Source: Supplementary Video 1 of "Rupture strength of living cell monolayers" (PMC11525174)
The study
The authors grow sheets of MDCK II cells (dog kidney epithelium) on a collagen scaffold between two test rods, then digest the collagen so that a single layer of cells is left hanging between the rods with no substrate. They stretch these sheets or treat them with drugs, measure tension and film them.

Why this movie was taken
It shows the basic stretching experiment on an untreated wild-type monolayer. One rod is displaced by a motorised manipulator so that the sheet is stretched at a constant 1% of its initial length per second; a force transducer records tension (not shown). Single-panel, low-magnification (2x objective) bright-field view with no fluorescent marker; grey levels are not a protein signal. Images were taken every 1 s. The printed clock is in seconds and runs from -12 to 764 s; time 0 is the onset of stretch. Scale bar 500 µm.

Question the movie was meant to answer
How does a substrate-free cell monolayer respond, in shape and integrity, to a steadily increasing stretch?

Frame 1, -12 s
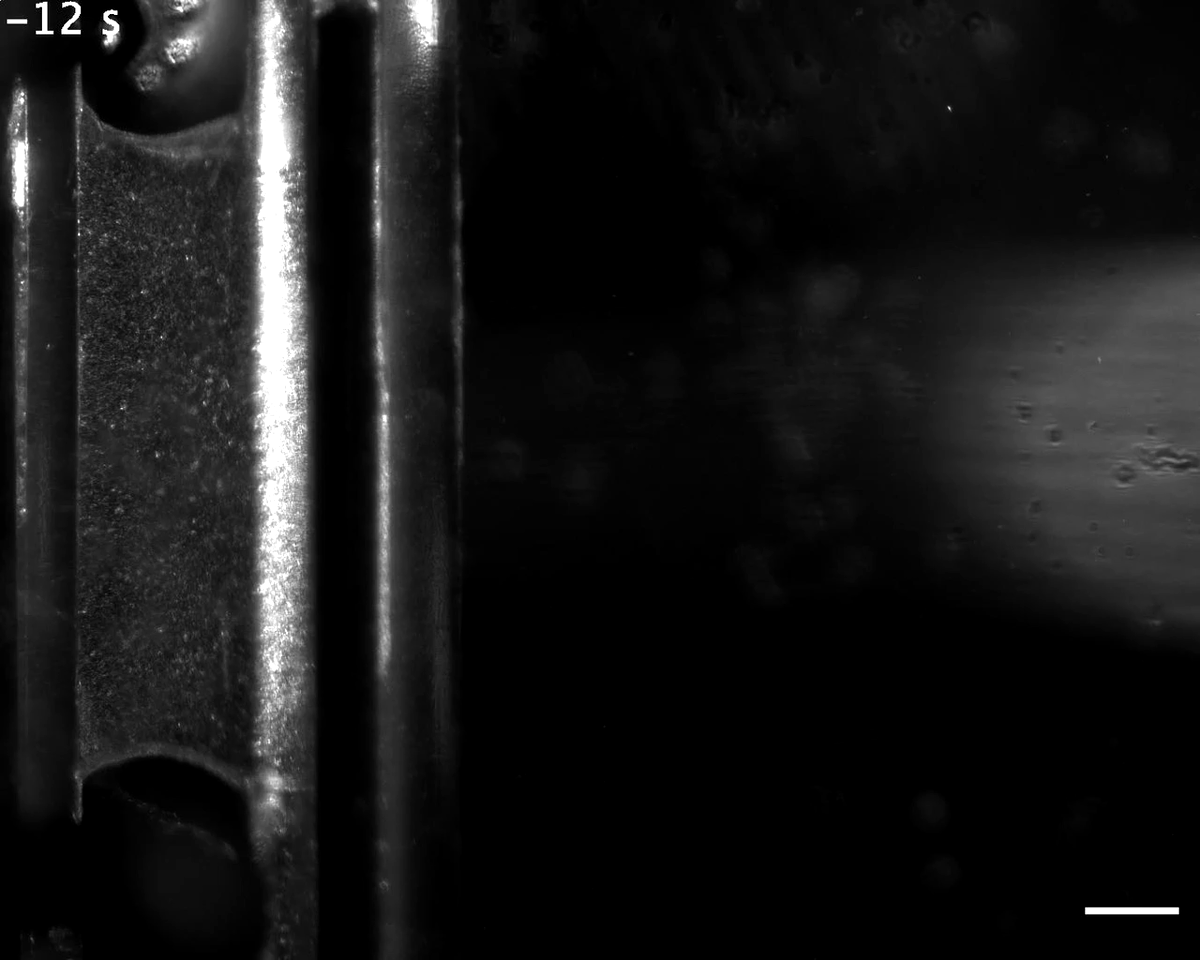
The MDCK II monolayer hangs as a living sheet between two rods, about 0.95 mm long in the direction it will be pulled and more than 3 mm wide. With its collagen digested, no matrix shares the load along the suspended span, so force must pass from cell to cell. In epithelia generally, E-cadherin junctions couple neighbouring actomyosin cortices, while desmosomes couple their keratin filaments. Myosin sets resting tension; keratin networks, slack at small strain, are known to tauten and stiffen cells at large strain. None of these molecules is visible here.

The sheet is still unstretched and intact: fine, cell-scale speckle runs continuously from rod to rod, with no hole or tear that I can resolve. Its two free margins bow inward between their attachments, as expected of a sheet already under contractile tension, although the shape left when the collagen was removed may contribute. Individual junctions cannot be resolved at this magnification.

Pulling at 1% of the initial length per second should lengthen this sheet by only about 8-9 µm each second, adding its own visible length in roughly two minutes. The ramp asks how far cells can deform before their junctions, or the cells themselves, give way, and where failure starts.

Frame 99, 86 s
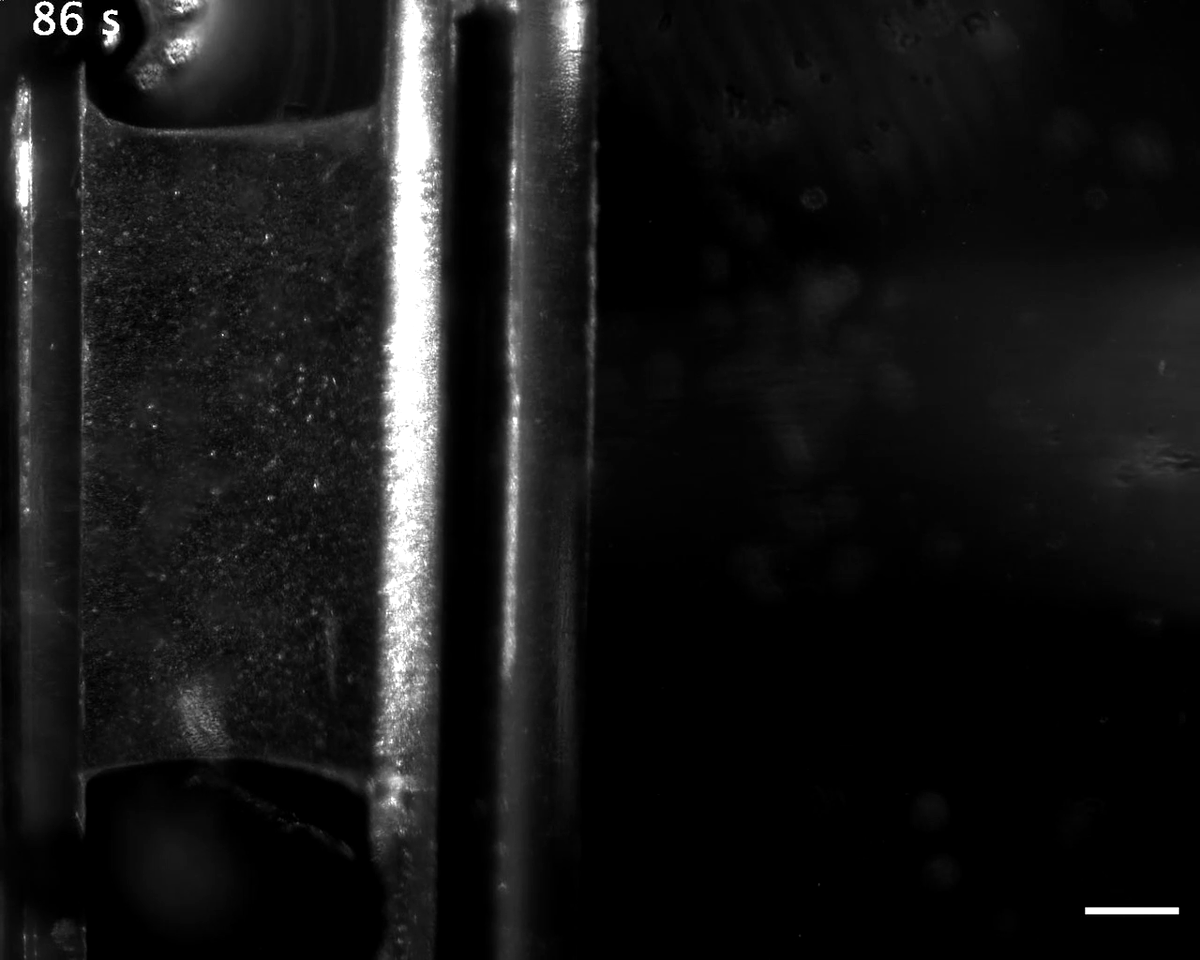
The monolayer takes up the first 86 s of the ramp by cell deformation, with no resolvable tear or detachment. Its suspended span grows from about 0.95 to 1.6 mm, roughly 70%. The rod advances about 8 µm per second, so the nominal 86% was probably reckoned from a slightly shorter length than the visible gap. Tissue specks spread apart by about 70% too, in proportion to their distance from the stationary side, so strain appears shared across many cells rather than concentrated in one band.

The sheet barely narrows at mid-span, and its bowed free margins flatten as tension along them probably outgrows the sideways pull. Wide attachments limit lateral contraction, so area rises nearly with length; if volume is conserved, cells must thin.

The stationary rod steps about 15 µm toward the pull within 10 s, then creeps only about 3 µm more. The step is too abrupt for a steadily growing load and may be the rod settling; the slow creep fits rising tissue tension. Actomyosin probably turns over enough to dissipate some stress, while keratin is increasingly loaded. The patch near one margin slides relative to the tissue, suggesting reflection rather than damage.

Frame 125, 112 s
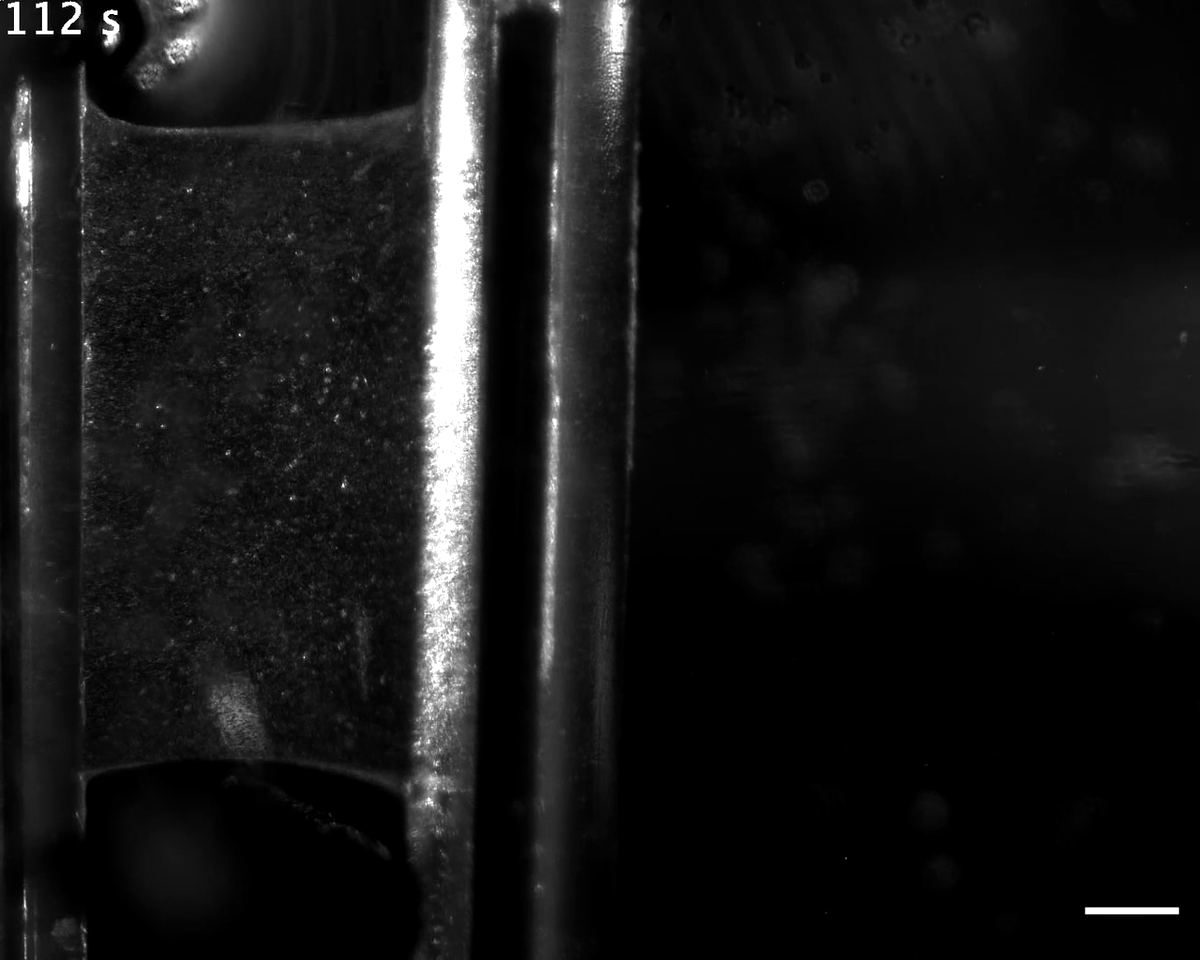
The monolayer has now reached about 1.9 times its starting length, still as one continuous sheet with no resolvable tear or detachment. Its span grows steadily from about 1.6 to 1.8 mm, close to the rod's 8 µm per second, so I see no sudden yielding. Clusters of tissue specks keep their arrangement as they spread apart by about 12%, in step with the whole span. This favours distributed cell elongation over local flow or large-scale neighbour exchange.

Mid-span width remains about 3.4 mm, so if cell volume is conserved, this interval alone thins the cells by a further tenth or so. Flattening also demands more surface, probably supplied from membrane folds and microvilli. In suspended MDCK sheets generally, cells elongate with the tissue on this timescale.

Cortical actomyosin is probably remodelling as keratin filaments straighten and carry more load through desmosomes. The stationary rod creeps less than 2 µm further, so tension is probably rising only gently.

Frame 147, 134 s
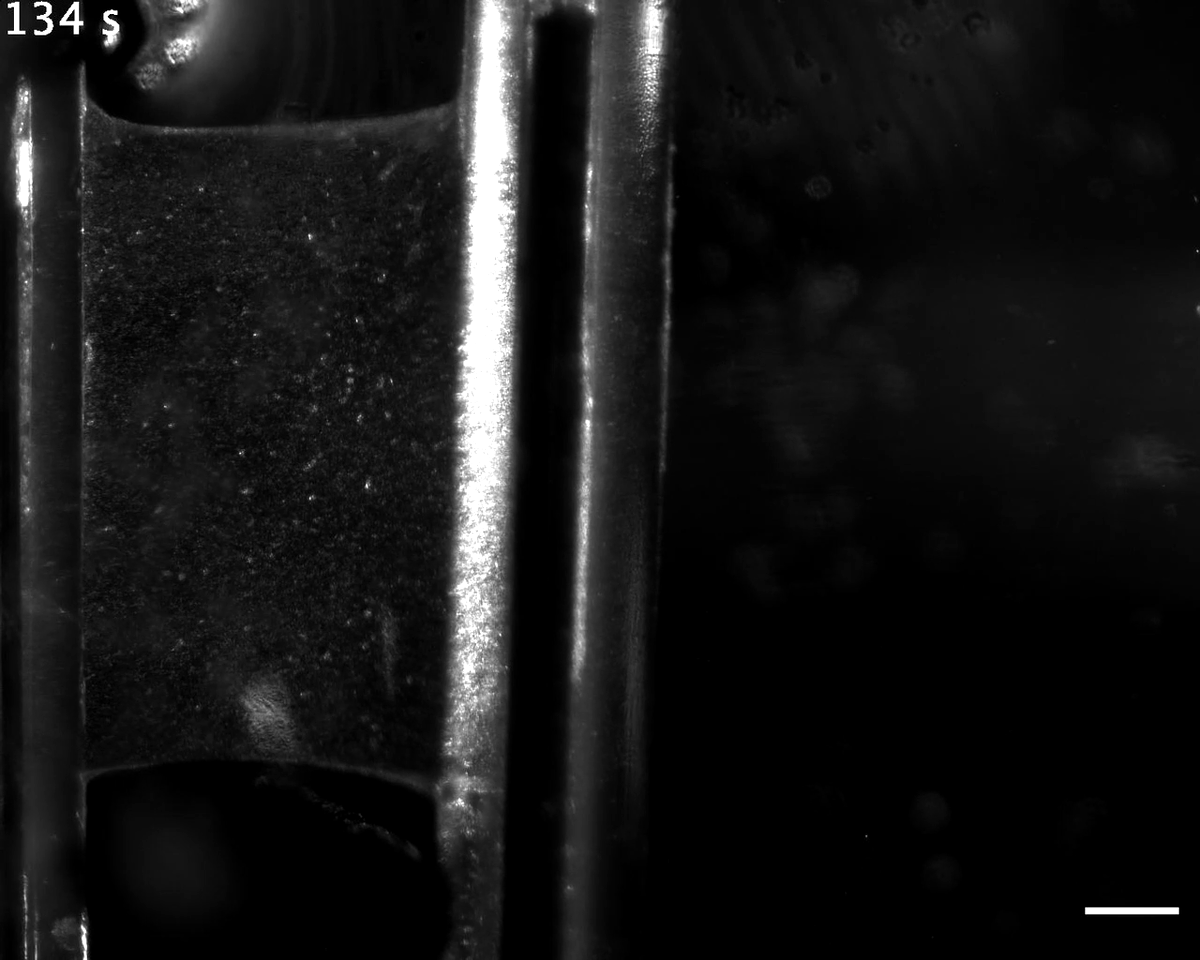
The monolayer keeps lengthening by cell deformation and shows no tear, but its cells are probably starting to slip at the stationary rod. Its span grows from about 1.8 to 2.0 mm, just over twice its starting length. Across the interior, specks spread apart by about 8-9%, nearly matching the whole tissue, so no region there has visibly softened or begun to flow. Within about 0.1 mm of the stationary rod, however, specks move off by some 20 µm, roughly twice what that strain allows. One that had lagged near the rod changes to a steady outward drift at about 120-130 s, as if its local anchorage had let go. Two minutes is too short for cell division to supply this area.

The width stays near 3.4 mm, so cells that conserve volume would now average just under half their original thickness. Junctions must hold while cell outlines lengthen, probably with actomyosin remodelling beneath them and a growing share of load on keratin-desmosome networks. The free margins, where cracks could plausibly start, remain smooth and unbroken.

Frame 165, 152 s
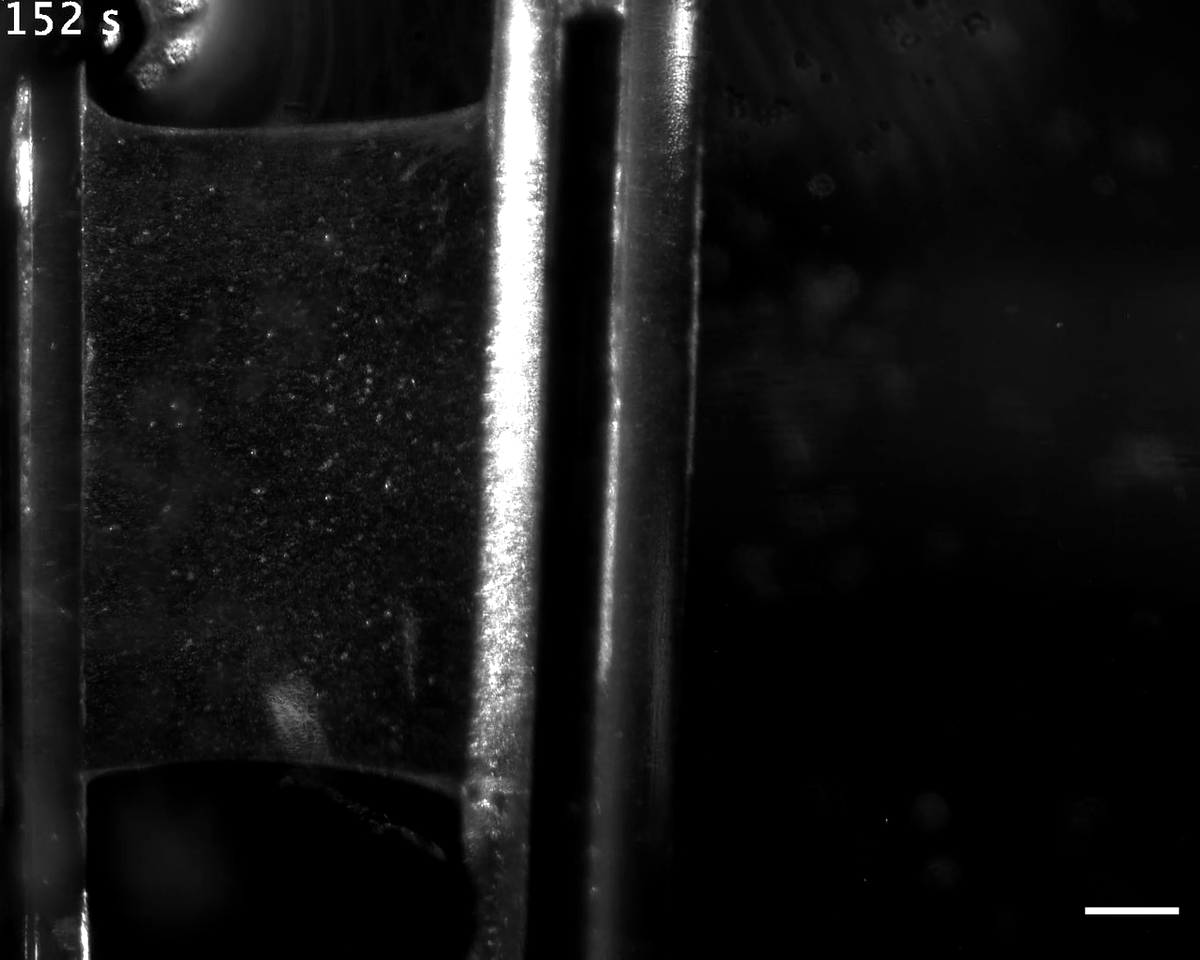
The monolayer continues to absorb most of the ramp by spreading strain across its cells, while tissue probably feeds out slowly from the stationary rod. Its span grows from about 2.0 to 2.1 mm, roughly 2.2 times its starting length. Interior specks spread apart by about 6%, slightly less than the span's 7%, and keep their arrangement. The difference appears beside the stationary rod, where specks depart at about 1 µm per second. I see no hole, margin notch or visible gap.

Even strain in the interior is informative: a weakened band of cells should take up extra elongation and spread its specks faster than its neighbours. A stiffening response would oppose such runaway, because the most stretched cells would resist further stretch most. Taut keratin-desmosome networks could provide this, while cortical actomyosin, which turns over in tens of seconds in cells generally, probably sheds part of its load. The bright-field view cannot test either idea.

Width is unchanged, so volume-conserving cells would average about 45% of their initial thickness.

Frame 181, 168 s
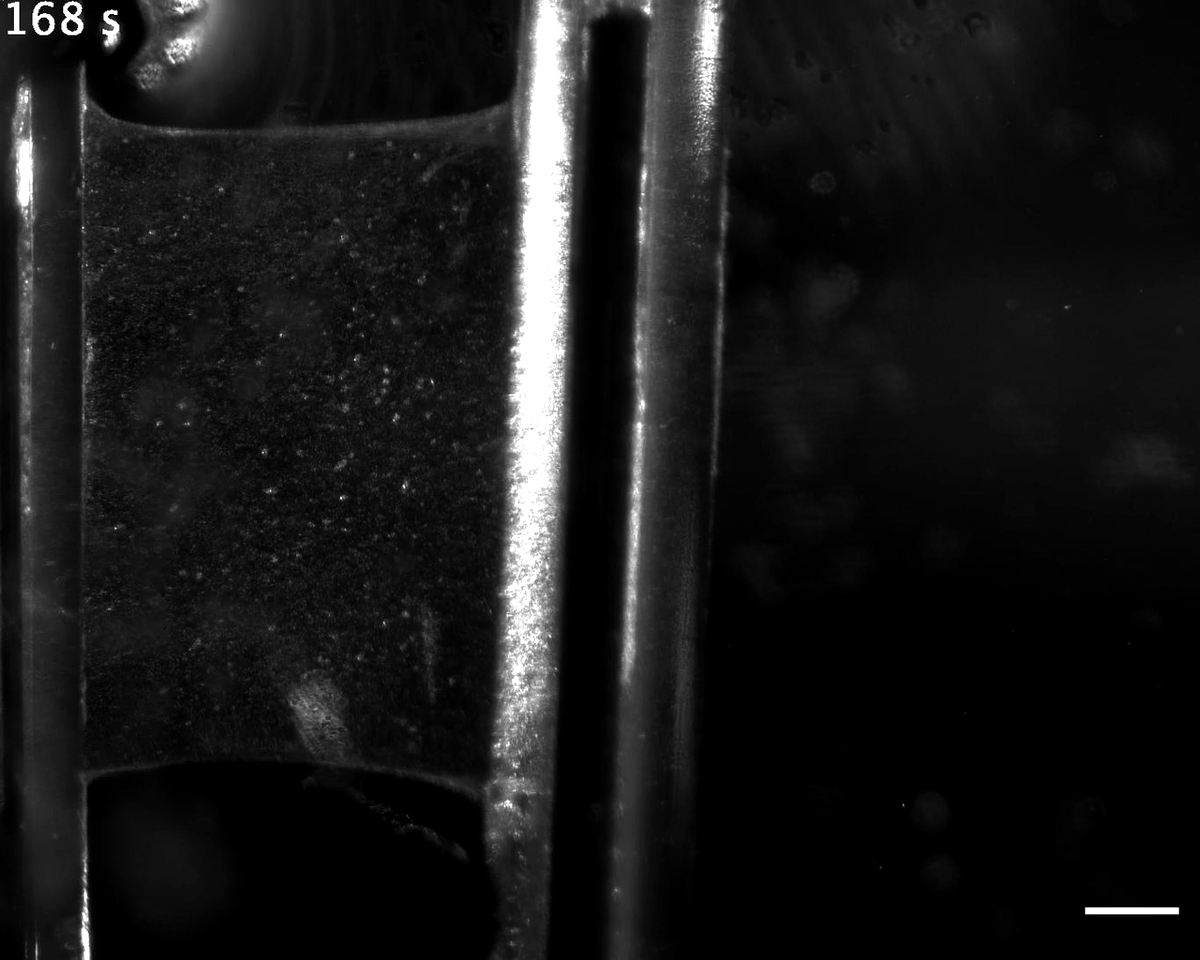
The monolayer is still extending as a coherent solid sheet, with no tear, though a little of its new length is probably tissue slipping from the stationary rod. Its span grows from about 2.1 to 2.3 mm, around 2.3 times its starting length, at close to the rod's 8 µm per second. Specks spread evenly across the interior by about 5%, against 6% for the span; the remainder appears within about 0.2 mm of that rod.

Width stays near 3.4 mm, so even interior cells are probably lengthening without narrowing. Constraint at the wide attachments therefore reaches well into the tissue, probably leaving cells under some sideways tension too. Junctions lying along the pull would have to lengthen, while those facing it are pulled most directly apart; their adhesion must still exceed the load.

No hole or margin notch is resolved, although separations between single cells could escape this magnification. Keratin-based stiffening remains a plausible but untested reason that strain has not localised within the span.

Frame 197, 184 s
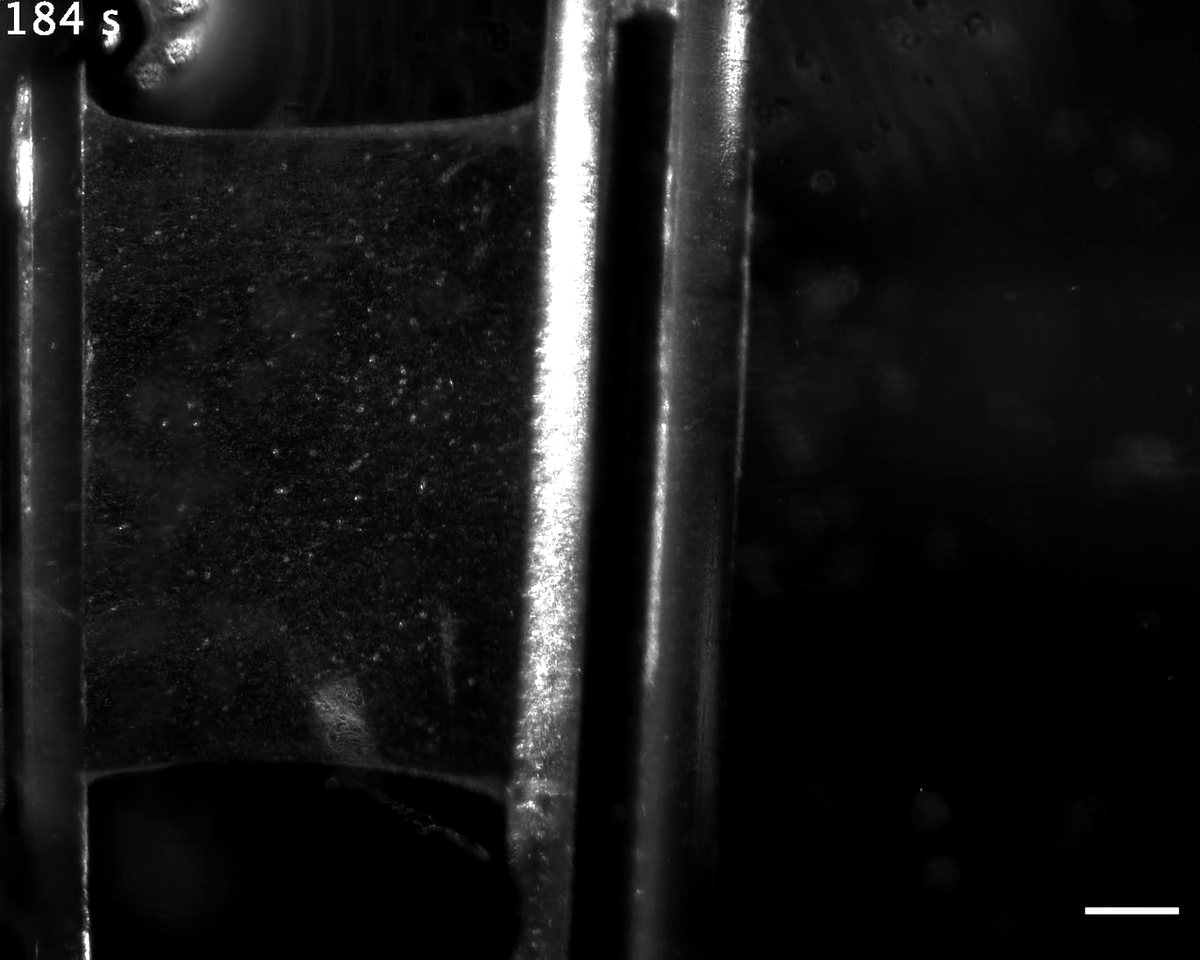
The monolayer remains mechanically continuous as the ramp takes it to roughly 2.4 times its starting length, and its resistance may now be climbing faster. Its span grows steadily from about 2.3 to 2.4 mm, while interior specks spread evenly by about 4-5%. The shortfall still appears beside the stationary rod. From about 170 s that rod creeps toward the pull roughly twice as fast as before. If its bending follows tissue tension, the cells are stiffening, as keratin-desmosome networks drawn taut would make them do; the network itself is not visible. I resolve no hole, margin notch or gap. Width is still near 3.4 mm, so volume-conserving cells would now average about 40% of their original thickness.

Survival at this stretch probably depends on many adhesive bonds sharing the load at each junction. Single cadherin bonds generally last only seconds under force, but neighbouring closed bonds can hold the membranes together while broken ones rebind. As load per bond rises, rebinding should eventually fall behind and a junction could peel open.

